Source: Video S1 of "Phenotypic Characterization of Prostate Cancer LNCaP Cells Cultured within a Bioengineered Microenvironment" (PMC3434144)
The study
The authors embed LNCaP cells, an androgen-dependent human prostate cancer line, as single cells in synthetic polyethylene glycol (PEG) hydrogels carrying RGD cell-binding motifs and cleavage sites for matrix metalloproteinases. They compare these 3D cultures with ordinary 2D cultures in growth, morphology, protein and gene expression, and response to a synthetic androgen.

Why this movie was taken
It is part of the basic description of how the cells behave in the 3D gel. It shows LNCaP cells in a 2% PEG hydrogel, filmed by time-lapse widefield microscopy from day 7 to day 12 of culture. The image is a single greyscale panel of transmitted-light appearance; no fluorescent marker is mentioned for this movie. The gel is thick, so objects lie at different depths and some are out of focus. There are 115 frames; the frame interval is not stated, but if evenly spaced over the five days it would be about 1 h. No clock is printed. Scale bar 100 µm.

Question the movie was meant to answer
How do the cells and multicellular structures in the gel develop over these days, and what, if anything, do they do in terms of movement?

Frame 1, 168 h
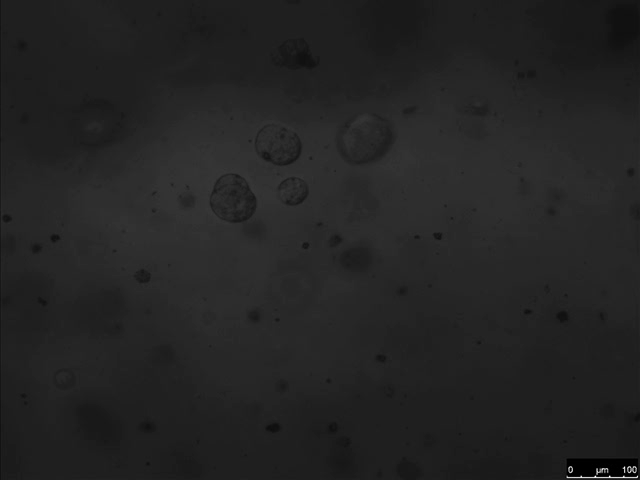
LNCaP cells, seeded singly in this PEG gel a week ago, have by now probably grown into compact multicellular spheroids, most likely each a clone of one founder. Three in-focus bodies about 45 to 70 µm across far exceed a single cell of roughly 15 to 20 µm, and their mottled interiors and smooth, sharp outlines suggest cells packed tightly enough to share one surface. In hanging-drop spheroids LNCaP cells carry more E-cadherin protein than in flat culture (PMC5037737), which would favour rounding. One spheroid has two lobes, which could be two neighbouring colonies pressed together or one growing unevenly; a single frame cannot decide.

The gel resists expansion, so a colony must push its mesh aside or cut its protease-sensitive crosslinks with MMPs, while RGD gives integrins a foothold. No protrusions or cells leaving the in-focus spheroids are visible, so invasion is not evident so far.

Growth is uneven: many small, dark, grainy bodies between the spheroids are probably dead cells or founders that never proliferated. A lobed body about 70 µm long joins a dark core to paler, mottled lobes, so it may be a colony holding some dead material rather than a wholly dead one. Blurred bodies are colonies at other depths, not necessarily less healthy ones; beneath one of them lies a faint patch, separated from it by a clear gap. The coming five days test whether spheroids enlarge by division, merge, shed cells, or move within or through the matrix.

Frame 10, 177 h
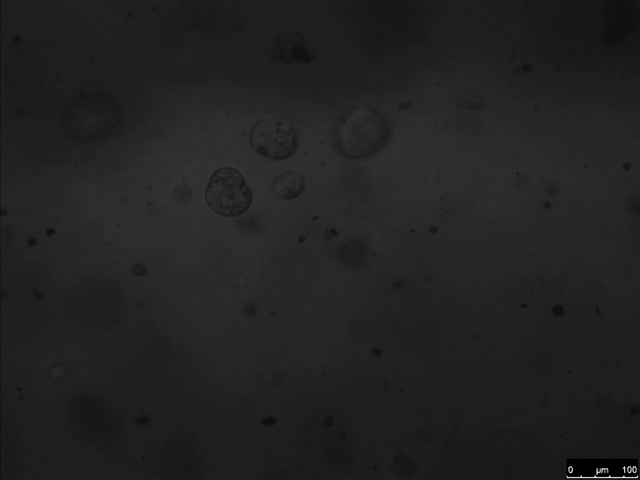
The rounder spheroid is already growing slowly, widening by about one to two micrometres over these nine hours, while the two-lobed spheroid and the small neighbour hold their size. Equal growth in depth would add roughly 6 to 7 per cent to the rounder one's volume, in line with LNCaP cells that typically double over a day or more.

The cells inside at least the two-lobed spheroid appear to shift against each other. Its mottling rearranges from one time point to the next and the curved seam between the lobes becomes harder to follow, yet the outline keeps its notches. This suggests neighbour exchange or division within a shared surface, although slight focus changes also alter this contrast. In the rounder spheroid a dark inclusion, perhaps a dying cell, stays at the same edge, arguing against whole-spheroid rotation there.

All colonies and the debris-like grains jump together by several micrometres in the first couple of hours and then stay put, so the sample drifted and no colony migrated. No protrusion, merger or escaping cell is visible.

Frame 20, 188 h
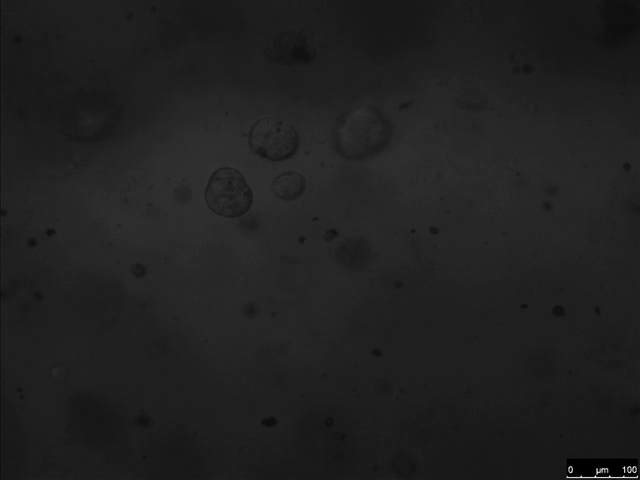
The two-lobed spheroid is rounding up: the smaller lobe blends into the larger over these eleven hours, while its overall length and width grow by only one to two micrometres. The notch on its outer side shallows by nearly half, whereas the one facing the small neighbour changes little, so the rounding is one-sided so far. The lobes therefore behave as one cohesive tissue. Cell-cell adhesion and cortical tension probably pull cells into the cleft and reduce the exposed surface, although division near the cleft could fill it too. The interior mottling again differs, consistent with cells still shifting inside. None of this settles whether the lobes began as one colony or two.

The rounder spheroid keeps growing and is now about 3 µm wider than at 177 h, a gain of about a seventh in volume if depth grew equally. It keeps its dark inclusion at the same edge, so it still shows no whole-body rotation. The small neighbour gains about a micrometre at most, too little to separate from focus change. The scattered dark grains neither divide nor visibly move relative to each other, supporting the view that they are dead or arrested. No spheroid migrates, and no cell visibly invades the gel.

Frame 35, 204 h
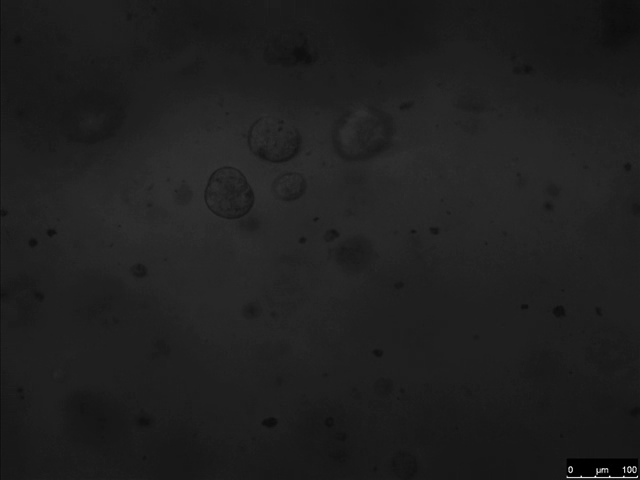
Both large spheroids and at least one colony farther off are now growing slowly in place. The rounder one widens on average from about 67 to 71 µm and the two-lobed one from about 70 to 73 µm, while the dark grains between them keep their size. The in-focus edges move outward gradually, favouring real growth over defocus. If the widening is similar in depth, the rounder one gained about a fifth more volume in 16 hours, plausible for slow division or cell enlargement; no individual mitosis can be resolved. The gel around them must be yielding, by being compressed or probably cut by MMPs.

The lobed colony with the dark core also broadens, from about 73 to 77 µm. Its pale lobes spread around a core that keeps its size, so this is a living colony and not a degenerating one.

The two-lobed spheroid still has a cleft on the side facing the small neighbour, so its rounding is only partial. Its interior mottling keeps changing, consistent with cells rearranging beneath a stable surface. The rounder spheroid's dark inclusion stays at the same edge, again giving no sign of whole-body rotation. No spheroid migrates, merges or visibly sends cells into the gel.

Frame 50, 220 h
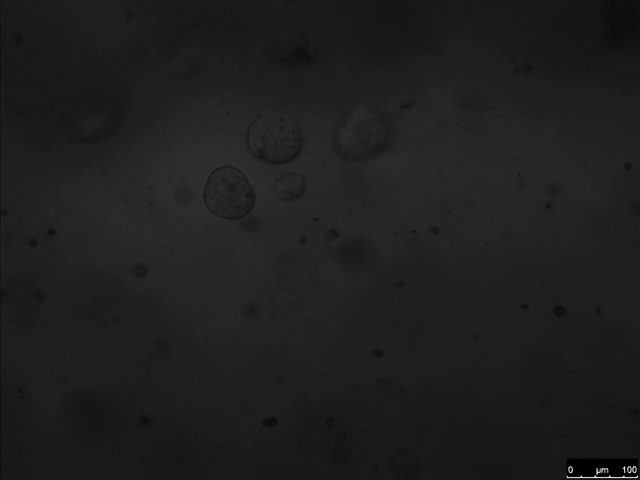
The two-lobed spheroid now almost completes the rounding that was only partial at 204 h. Its remaining cleft grows shallower step by step until one nearly smooth, egg-shaped outline encloses both lobes. It also becomes about 3 µm wider and slightly longer. Cortical tension and adhesion alone, at constant volume, would be expected to shorten the long axis, so added cell volume is probably filling the cleft while tension smooths the surface. Its interior mottling again changes, consistent with cells rearranging, though no single cell or division can be followed.

The rounder spheroid speeds up, widening on average from about 71 to 78 µm and requiring the gel to keep yielding. Both its edge inclusion and small dark spots on the opposite side hold their places, strengthening the case against whole-body rotation. The colony with the dark core broadens too, by several micrometres. The small neighbour keeps its size, so growth differs between colonies even side by side. No colony migrates through the gel, and no protrusion or escaping cell is visible.

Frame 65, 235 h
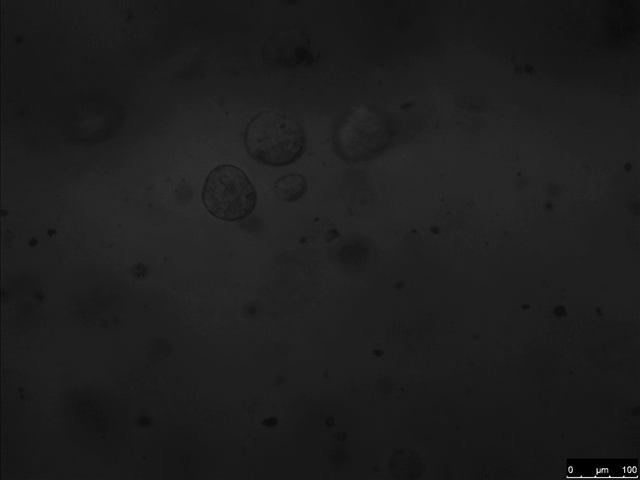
Both large spheroids keep expanding in place, and the rounder one is now growing as fast as at any time so far, about 0.4 µm of width per hour. It widens on average from about 78 to 84 µm and the formerly two-lobed one from about 75 to 79 µm. If the spheroids grow equally in depth, the rounder one has doubled its volume since 188 h, in about 47 h, a pace compatible with LNCaP division, though cell swelling or a fluid-filled space could contribute.

Their edges advance on several sides, and the small objects within about 120 µm are being pushed outward with the gel, by about 2 µm since the first day, while most of those farther away shift by well under a micrometre. The colonies therefore displace their matrix at least in part, as spheroids do in agarose gels (PMC2645686); MMP cutting may add to this but cannot be seen. The gap between the two large colonies narrows without contact.

The formerly two-lobed spheroid stays egg-shaped as its internal pattern changes again, so its cells probably still rearrange beneath a stable, tensed surface. The rounder one keeps its edge inclusion in place, again without whole-body rotation. The small neighbour does not grow, perhaps because fewer of its cells are cycling. A tiny speck beside the rounder spheroid does not lengthen, so it gives no evidence of a protrusion, and no cell visibly leaves.

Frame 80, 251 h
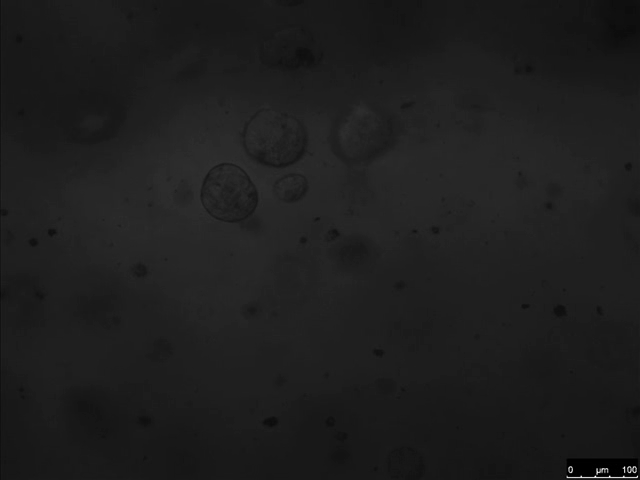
Both large spheroids go on expanding, which favours continued net cell gain over a brief swelling episode. The rounder one widens on average from about 84 to 89 µm, slightly more slowly than before, and the egg-shaped one from about 79 to 83 µm at an unchanged pace; equal growth in depth would add roughly a sixth to a fifth to their volumes. The nearest grains have now been pushed outward by between 2 and 3 µm since the first day, so the gel is still being displaced around the colonies, and neither spheroid migrates through it.

Beneath the blurred colony beside the rounder spheroid, the clear gap that had separated it from the faint patch below begins to close. The patch itself does not lengthen, so the colony's lower edge has probably grown down to meet or overlap it; cells reaching into the gel are not excluded at this focus.

The egg-shaped spheroid's internal texture changes repeatedly, yet a dark inclusion stays at its edge facing the small neighbour. This argues against whole-body rotation here too and fits local cell rearrangement, although focus also affects the texture. In the rounder spheroid the edge inclusion stays put, but the small spots opposite become less distinct and are now weaker landmarks. The small neighbour keeps its size. No merger, protrusion or escaping cell is visible from the in-focus spheroids.

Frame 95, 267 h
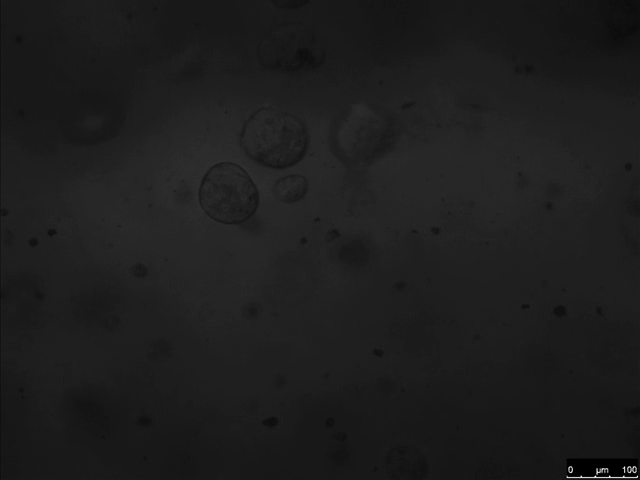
The two large spheroids keep adding volume in place, but their paces now diverge. The egg-shaped one widens steadily, on average from about 83 to 87 µm, whereas the rounder one slows, from about 89 to 93 µm, roughly 0.2 to 0.25 µm per hour against 0.4 at its fastest. Net cell gain probably still outpaces death in both. In the rounder one fewer cells may be cycling or more may be dying, perhaps from limited nutrients or compression by the displaced gel; compression does curb division in agarose-grown mammary tumour spheroids (PMC2645686), but nothing here reports the cause.

The colony with the dark core is now about 100 µm wide, against 70 µm on the first day. Its core can be followed as the same object throughout, so it is probably dead or dense material within a living, growing mass.

The egg-shaped spheroid's interior changes again and its edge inclusion becomes less distinct, perhaps through burial or movement out of focus, so that landmark against rotation weakens. The small neighbour keeps its size.

Beneath the blurred colony beside the rounder spheroid, the narrowing lower edge now runs into the faint patch as a neck. The patch is no longer or darker than on the first day, which favours a colony growing over an object already there at another depth. Cells extending from the colony are not ruled out, so absence of escape holds securely only for the in-focus spheroids.

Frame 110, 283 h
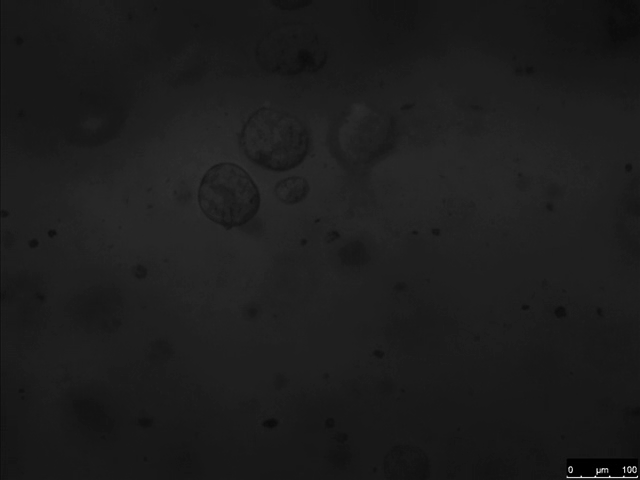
The egg-shaped spheroid breaks its smooth outline for the first time since it rounded up. A faint point appears on its rim at about 280 h, on the side away from the rounder spheroid, lingers through 281 and 282 h, and by 283 h has become a nub reaching about 6 µm into the gel, with dark streaks running inward from it. Such local change over about three hours, after days of slow expansion, suggests a local failure or contraction of the tensed surface rather than growth. Cells may be squeezing out through a weak point in the surface or gel, or one may be blebbing, dying or starting a protrusion; the images cannot separate these, so this is not yet invasion.

The rounder spheroid has slowed markedly, widening by only about 2 µm in these 16 hours, about a third of its fastest pace, while the egg-shaped one gained nearly 3 µm and the small neighbour stayed the same. The egg-shaped spheroid's edge inclusion is distinct again, so its earlier fading was probably focus and it still argues against whole-body rotation. The neck between the blurred colony and the faint patch beneath it grows darker, but the patch's far end does not advance, giving no support for cells escaping there.

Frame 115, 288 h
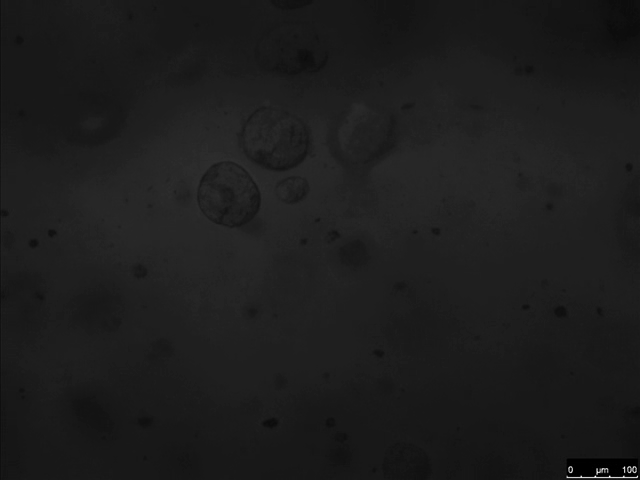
The egg-shaped spheroid takes back most of its nub and closes its outline again. The bulge is already nearly flat at 284 h, within an hour of its greatest reach, and only a low tip of one to three micrometres remains on the rim through 288 h. The dark streaks behind it give way to dark patches as the interior texture changes. Because this reversed within an hour or so, the lasting surface failure or cell escape I considered at 283 h now looks unlikely. A brief bleb, a local contraction or a rounded cell being drawn back into the tissue would fit better, with cortical tension and adhesion probably restoring the surface. A dying cell is not excluded.

The egg-shaped spheroid widens by at most a micrometre or two, and the rounder one and the small neighbour hardly change, as expected for five hours of slow growth. The rounder spheroid's edge inclusion stays put. Across the movie, the in-focus LNCaP colonies mostly expand and reshape in place: their cells appear to rearrange and the gel is pushed aside around them, but no colony migrates and none clearly invades the gel.

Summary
Single LNCaP cells had probably already grown into cohesive, mostly clonal spheroids by 168 h. Cell-cell adhesion and cortical tension probably hold each smooth surface, while net cell gain pushes it into the gel. The rounder spheroid grew from the start, fastest between about 204 and 251 h, and slowed to about a third of that pace after 267 h. The two-lobed one held its size until about 177 h and then grew steadily. By 288 h their mean widths had gone from about 63 to 96 µm and from about 68 to 92 µm. If depth grew equally, their volumes rose about three-and-a-half-fold and two-and-a-half-fold, a net doubling every two and a half to four days, though swelling or a fluid space could contribute. The two-lobed spheroid lost its cleft between about 180 and 220 h and became egg-shaped. From 280 h it pushed out a small nub, largest at 283 h and mostly withdrawn by 284 h. The small neighbour stayed near 45 µm, and the scattered grains, probably dead or arrested cells, never grew.

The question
The movie answers this partly. It clearly shows colonies enlarging, rounding and smoothing in place (168, 188, 235 and 267 h). Colonies and grains shift together in the first hours, which is sample drift. After that, objects within about 120 µm of the two large spheroids, including the small neighbour, are slowly pushed 1 to 4 µm outward, and more distant ones mostly a micrometre or less. The gel is therefore displaced by growth, with MMP cutting possible but unseen, and no in-focus colony migrates actively. No neighbours merge, although the gap between the large spheroids narrows from about 38 to 15 µm. Interior texture changes repeatedly beneath stable outlines, faster in the large spheroids than in the small one beside them. This suggests cells move within spheroids, but focus also alters texture and no cell can be tracked. Persistent edge inclusions and interior patterns that do not turn argue against sustained whole-spheroid rotation. The nub was transient. Invasion is not seen from sharply focused colonies; one blurred colony remains uncertain. Division and death cannot be resolved.

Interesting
First, a lobed colony with a dark core, which could have been taken for a degenerating cluster at 168 h, grew throughout, from about 70 to 104 µm wide, and became a broad, rounded mass around the same core. Living cells may be growing around dead material. I am confident it grew, but unsure what the core is; live/dead staining, cleaved caspase-3 and confocal sections would tell.

Second, the blurred colony beside the rounder spheroid changes from a closed oval at 168-188 h to a shape with a neck toward a faint patch at 267-288 h. The patch was already there at 168 h and never lengthened; only the gap between them filled in, from about 240 h. This favours a colony growing over an object at another depth, but outgrowth is not excluded; z-stacks with membrane and actin labels, with and without MMP inhibition, would separate these.

Third, the small neighbour barely grew beside two expanding colonies, and the fastest of these later slowed while its egg-shaped partner did so much less. This suggests colony-specific differences in cycling, death or local compression rather than one shared nutrient limit. I am confident of the differences, not their cause. EdU and cleaved caspase-3 staining, lineage barcoding and local stiffness measurements could test it.

